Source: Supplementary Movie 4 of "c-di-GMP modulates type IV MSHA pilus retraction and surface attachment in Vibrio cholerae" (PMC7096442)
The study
The authors label MSHA pili, thin surface filaments, on living V. cholerae O1 El Tor bacteria. They test how the second messenger c-di-GMP and the pilus ATPases, including the polymerization ATPase MshE, affect pilus behaviour and attachment.

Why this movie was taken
It shows the mshE L10A/L54A/L58A strain, whose three point mutations stop MshE binding c-di-GMP. The pilin carries a cysteine (mshA T70C) so that a fluorescent maleimide dye can label it; which Alexa Fluor dye was used here is not stated. Single panel: green (a colour map) is digitally filtered dye fluorescence from labelled pilin; grey is the bright-field image of the cell bodies. By the methods, labelled cells sit on an agarose pad. Images are stated to be 6 s apart over 10 min, played at 10 frames per second, but this file has only 41 frames, so its real time span is uncertain. No clock or scale bar is visible.

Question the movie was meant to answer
How do the labelled pili on these mutant cells behave over time, if they change at all?

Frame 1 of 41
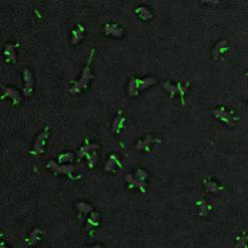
These are *Vibrio cholerae* cells carrying MSHA pili, type IV filaments built from MshA pilin that help the bacterium attach to surfaces. From other work, the ATPase MshE drives pilin from the inner membrane into the base of the growing filament, while PilT powers retraction, returning subunits to the membrane. c-di-GMP binding to MshE normally favours extension, coupling piliation to the signal that promotes a sessile life. Here three substitutions block that binding, but this triple mutant is not a dead motor: in other work it fully restored pilus production to cells lacking MshE and appears constitutively active [PMC5013675], so it is used as a mimic of the c-di-GMP-bound state [PMC9815625]. The movie therefore asks whether pili still retract when the extension motor no longer listens to c-di-GMP. Maleimide attaches to the cysteine in MshA, and one such dye also crosses the outer membrane and labels unassembled pilin [PMC9815625], so labelled pilin should be traceable in filaments and in the membrane.

At the start, many cells already bear external pili: straight or curved filaments project from poles and flanks, some nearly as long as a cell body, alongside short stubs or foci. This is what an active mutant MshE would produce. A few filaments have no visible cell beside them and may be shed pili. Some cell bodies glow weakly and diffusely, which could be unassembled or retracted pilin in the membrane, or out-of-focus pili. One frame cannot tell whether the short foci are retracting, growing or static.

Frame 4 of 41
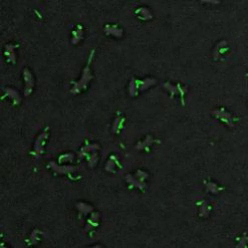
A few cells have probably begun retracting individual pili, while most filaments hold still. In the central cluster, one cell loses the bright stub at its lower pole between the first two frames, too fast to show how; its body gains no clear fluorescence, so return of that MshA to the membrane is not demonstrated. Over the next frames a polar stub on a cell in the neighbouring clump shortens to a faint point, a short rod on a cell near the top shrinks to a spot, and small foci disappear beside the long bent filament and beside a cell at far right. Shortening in place fits PilT-driven retraction better than breakage, but the abrupt losses could also be detachment, and a rod that becomes a bright spot may simply have turned to point along the line of sight.

The long filaments, the hooked pili and the cell-free pieces barely change, and one cell-free filament does not dim at all, so bleaching cannot explain the selective losses. No pilus clearly lengthens, so this interval gives no evidence of new extension by the mutant MshE.

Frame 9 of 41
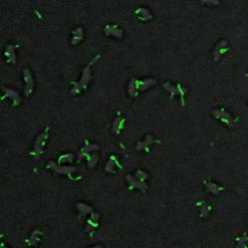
One cell near the top has very probably retracted most of its visible pili, giving the clearest sign so far of active filament disassembly. Its bright flank patch collapses within about one frame, the polar spot disappears in the next, and a faint band remains across a body that now glows more evenly than most neighbours. That glow fits labelled MshA in the inner membrane after retraction, presumably through PilT. It is supportive rather than decisive: the digital filter darkens the surroundings of a bright pilus, so some glow would be unmasked by any kind of loss.

The long polar pilus abruptly swings to a new angle midway through the interval, then holds it at unchanged length, so it has pivoted without retracting. A polar pilus on a cell at far right tilts between the same two frames. The filaments may have released contacts on the pad, and the coincidence suggests a shared small disturbance; neither is shown directly.

Small losses elsewhere include a faint focus below the curved cell at upper right. Most other pili persist, so retraction remains asynchronous between cells. No filament clearly extends.

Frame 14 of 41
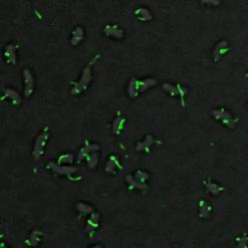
Retraction continues one pilus at a time, and here one is caught in progressive stages. On the lone cell left of the central cluster, the stub at the lower pole holds its length briefly, draws in to a spot at the cell edge, then fades and is gone within about three frames. Inward shortening toward a fixed base argues for depolymerization, probably PilT-driven, over shedding, which should leave a free piece. The same cell's flank foci persist, so pili on one cell behave independently.

On the cell to the right of the central pair, which carries the long bent filament, a short flank stub shrinks to a bright focus and then starts to fade. The residual spot may be a short remaining filament or a paused retraction. Not every change of shape is retraction: the rod at the upper pole of the lower cell of the pair at right becomes rounder almost at once, then lies at a new angle with nearly the same signal, so it has most likely swung round.

The pivoted polar filament keeps its length and angle. Cell-free pieces persist, as expected without a retraction machine, and no labelled pilus clearly extends.

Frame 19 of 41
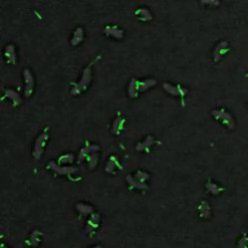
Retraction spreads: seven cells lose a labelled pilus or focus within these few frames, the densest run of losses so far, and the area covered by labelled pili is now about a quarter below its starting value. The lower cell of the pair at right dismantles about half of its bright signal. Its flank focus goes first; the large focus near the upper pole then draws out into a streak and dims. Its body gains no more than a slight glow, so return of this MshA to the membrane is likely but not clearly seen. Its neighbour loses one focus but keeps two projecting pili.

The curved polar pilus on the cell above shrinks to a faint spot and vanishes within about two frames. On the cell with the long bent filament, the residual flank focus also disappears, so that spot was probably a stage in retraction. The bent filament itself stays put. Repeated exposure can itself trigger MSHA retraction in other work [PMC9815625], so this clustering may partly be a response to imaging.

One possible gain appears: a small focus emerges at full brightness in one frame beside a cell at far left and persists. It could be new extension using labelled pilin, but a pilus swinging into view is equally plausible. The pivoted polar filament dims along its shaft without shortening.

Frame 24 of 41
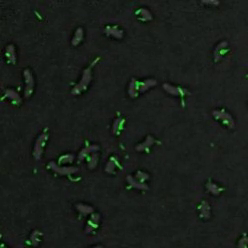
Retraction slows to a few cells, while most MSHA pili stay put. In the pair near the bottom, the curved stub at the lower cell's free pole shortens within two or three frames to a small spot at the cell edge, while the thick pilus across the same cell persists. The short flank pilus on the cell with the pivoted polar filament also shrinks to a faint point. Loss toward a fixed base, with no free piece left behind, again favours depolymerization. Both leave small remnants, so they may have stopped just short of complete retraction.

The pivoted filament itself becomes brighter and more even along its shaft, so its earlier dimming was probably tilt or focus rather than disassembly. It holds its length until the last frame, when it may have drawn in slightly. The early-retracting cell near the top loses its last side spot, without a further rise in body glow. The lower cell of the right-hand pair keeps its remaining foci.

One focus on a far-left cell brightens late, but nothing projects from it, so new extension remains unproven. The persistent filaments may lack an engaged retraction motor or be stuck to the pad.

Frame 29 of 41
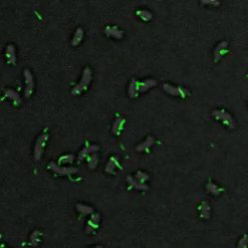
The mutant cells can still retract long, persistent MSHA pili. The pivoted polar filament draws in over two frames, then collapses rapidly to a short bent remnant at the pole, to a spot, and is gone. The loss ends at the filament's own base and leaves no free piece, which strongly favours depolymerization, presumably PilT-driven. Its pole shows no measurable tug toward the filament as the pilus shortens, and the remnant is bent, so the tip was probably free of the pad and the retraction unloaded.

On the cell to the right of the central pair, the projecting pilus first folds back toward the body, then shortens until only the segment across the cell remains. On the top cell, a polar rod becomes a bright spot, and the flank pilus on the same cell almost disappears, then returns brighter and at a new angle. Both changes are best explained by the cell or its pili turning, not by retraction.

The pivoted filament's earlier persistence was therefore a long pause before retraction, so lasting pili need not be permanently stuck or without a motor. Many others still hold, including the cell-free pieces, and no pilus clearly extends.

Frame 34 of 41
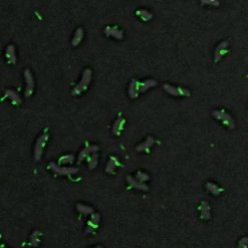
Retraction continues in several cells. On the upper cell of the pair at lower right, the projecting polar MSHA pilus holds at first, shortens to a spot at the pole, then vanishes, while its neighbouring pilus on the same cell barely changes. A cell at the lower right corner also loses its remaining upper focus. In the clump near the centre, the upper cell's large focus disappears within one frame and its glow looks more even, as expected if labelled MshA spread into the inner membrane, though it is too abrupt to show shortening.

One loss may be shedding instead. The faint remnant at the pole of the clump's lower cell vanishes in the last frame, just as a pale speck appears beside it, free of the cell. The speck carries little label, so debris drifting in is also possible.

The straight, cell-length filament in the central cluster, in place until now, kinks and its far end moves closer to the cell. Its total signal falls by less than a tenth, so bending after a tip release is better supported than partial retraction; rotation or a second, overlapping pilus could look similar.

The segment left across the cell right of the central pair shortens once more, then stalls, suggesting that retraction can stop partway. Many other pili and the cell-free pieces persist, with no clear extension.

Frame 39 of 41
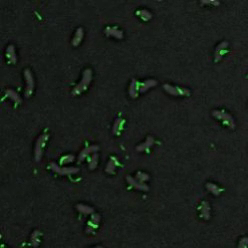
Retraction has nearly paused: most MSHA pili, including the kinked former straight filament, hold their shape. The clearest change is at the far-left cell's lower pole, where the pilus alternates between an upright streak and a compact spot, then lies as a short rod pointing away from the cell. Its signal stays roughly constant through these changes. A filament that lengthens and shortens from frame to frame with steady brightness is turning in and out of the plane around its base, so this is a flexible, pivoting pilus, not convincing evidence of extension.

The arched pilus over the small cell in the left cluster holds its span, then draws together and brightens by about half over the last two frames, as the faint limb at the far end of the cell disappears. Depolymerization would remove signal from the filament, so folding, or the cell rolling to bring the pilus into focus, must contribute. Retraction may be under way as well, but is not shown.

The segment across the cell right of the central pair now looks thinner and slightly longer, so part of its earlier shortening may have been a change in orientation. The remaining pili show pauses between retractions, rather than proof of permanent arrest.

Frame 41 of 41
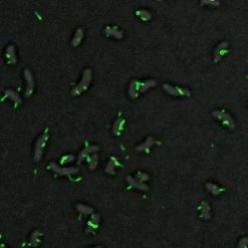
The arched MSHA pilus on the small cell in the left cluster draws up further, and the remaining segment becomes short, thick and bright. Its signal stays well above the level it had as a full arch, so folding or rolling out of the plane remains at least as likely as retraction. On the upper right cell, the flank pilus compacts slightly, too little to call retraction. Other pili hold, including the far-left cell's rod and the cell-free pieces.

Over the whole movie, at least a dozen of these mutant cells lose labelled pili, one at a time and with long pauses, while a cell-free filament keeps its length and brightness. Clear body glow follows in only one or two cells. Retraction therefore does not need c-di-GMP bound to MshE. In other work this triple mutant behaves as a constitutively active extension motor [PMC5013675, PMC9815625], so the stronger reading is that an extension motor locked on does not prevent retraction. Nor can loss of c-di-GMP from MshE be what started it here. No pilus unambiguously extended during the movie, so active MshE did not visibly replace the pili that were lost. Repeated imaging can itself trigger MSHA retraction [PMC9815625], and this movie has no control for that.

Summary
MSHA pili are polymers of MshA pilin. From other work, MshE drives their extension, while PilT powers retraction by returning pilin to the inner membrane. MshE here cannot bind c-di-GMP, but in other work this triple mutant restores piliation and behaves as constitutively active [PMC5013675, PMC9815625]. As expected, many cells already bear labelled pili at frame 1.

Cells then lose pili one at a time. One cell near the top loses nearly all its filaments by frame 9. Losses cluster in frames 15–18, when seven cells lose a pilus or focus; by then the area of labelled pili is about a quarter below its starting value, and it changes little afterwards. A long polar filament pivots by frame 9, holds its length, then collapses to its base between frames 24 and 29. Single losses continue to frame 34 and nearly stop by frame 39. Many pili persist throughout, and a cell-free filament never dims.

Elapsed time is uncertain: 40 intervals make about 4 min at 6 s each, or about 10 min if frames were thinned.

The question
The movie answers much of it. The labelled pili are dynamic, and the main visible change is loss, best explained by retraction where shortening toward the cell is seen. The strongest evidence is the long polar filament (frames 24–29) and the polar stub on the lone cell left of the central cluster (frames 11–13). Steady brightness of the cell-free filament rules out bleaching. Retraction therefore does not require c-di-GMP bound to MshE, and an extension motor thought to be locked on does not prevent it.

Retraction is asynchronous and incomplete. Several shape changes are turning or folding instead: the far-left pilus toggles between spot and rod (frames 33–39), and the arched pilus brightens as it shortens (frames 38–41). One remnant may have been shed at frame 34. No pilus unambiguously extends. Labelled extension can be seen with this method, as in the paper's extension movie, but rare or weakly labelled growth could still be missed. Body glow is weak evidence, because the filter darkens the surroundings of bright pili. PilT's role and any difference from wild type are untested here.

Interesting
First, pili wait for very different times and then disappear quickly; the long polar filament holds for over 20 frames and is gone about five frames after it starts to shorten. Starting retraction, perhaps by motor engagement or tip release, may be the slow step. Moderately sure. Test with wait-time distributions at the true frame rate, alongside tagged PilT and a *pilT* deletion; that deletion also reduces piliation [PMC9815625], so degrading PilT after pili form would be cleaner.

Second, pili on one cell behave independently, and some seem to stop partway, as on the cell right of the central pair (frames 30–41) and the remnant stub in the bottom pair (frames 21–41). Each pilus machine may engage its own motor, with stalls reflecting motor loss or adhesion. Sure of the independence, less of the stalls, since tilt could mimic them. Test with three-dimensional imaging and less adhesive pads.

Third, the trigger may be the imaging itself. In other work, exposures every 3 s drive MSHA retraction across the field within 3 min [PMC9815625]. Losses here are concentrated in the first half, but many pili survive, so an active MshE might partly resist such a trigger. This is a guess. Test by varying light dose and interval in mutant and parent, side by side.

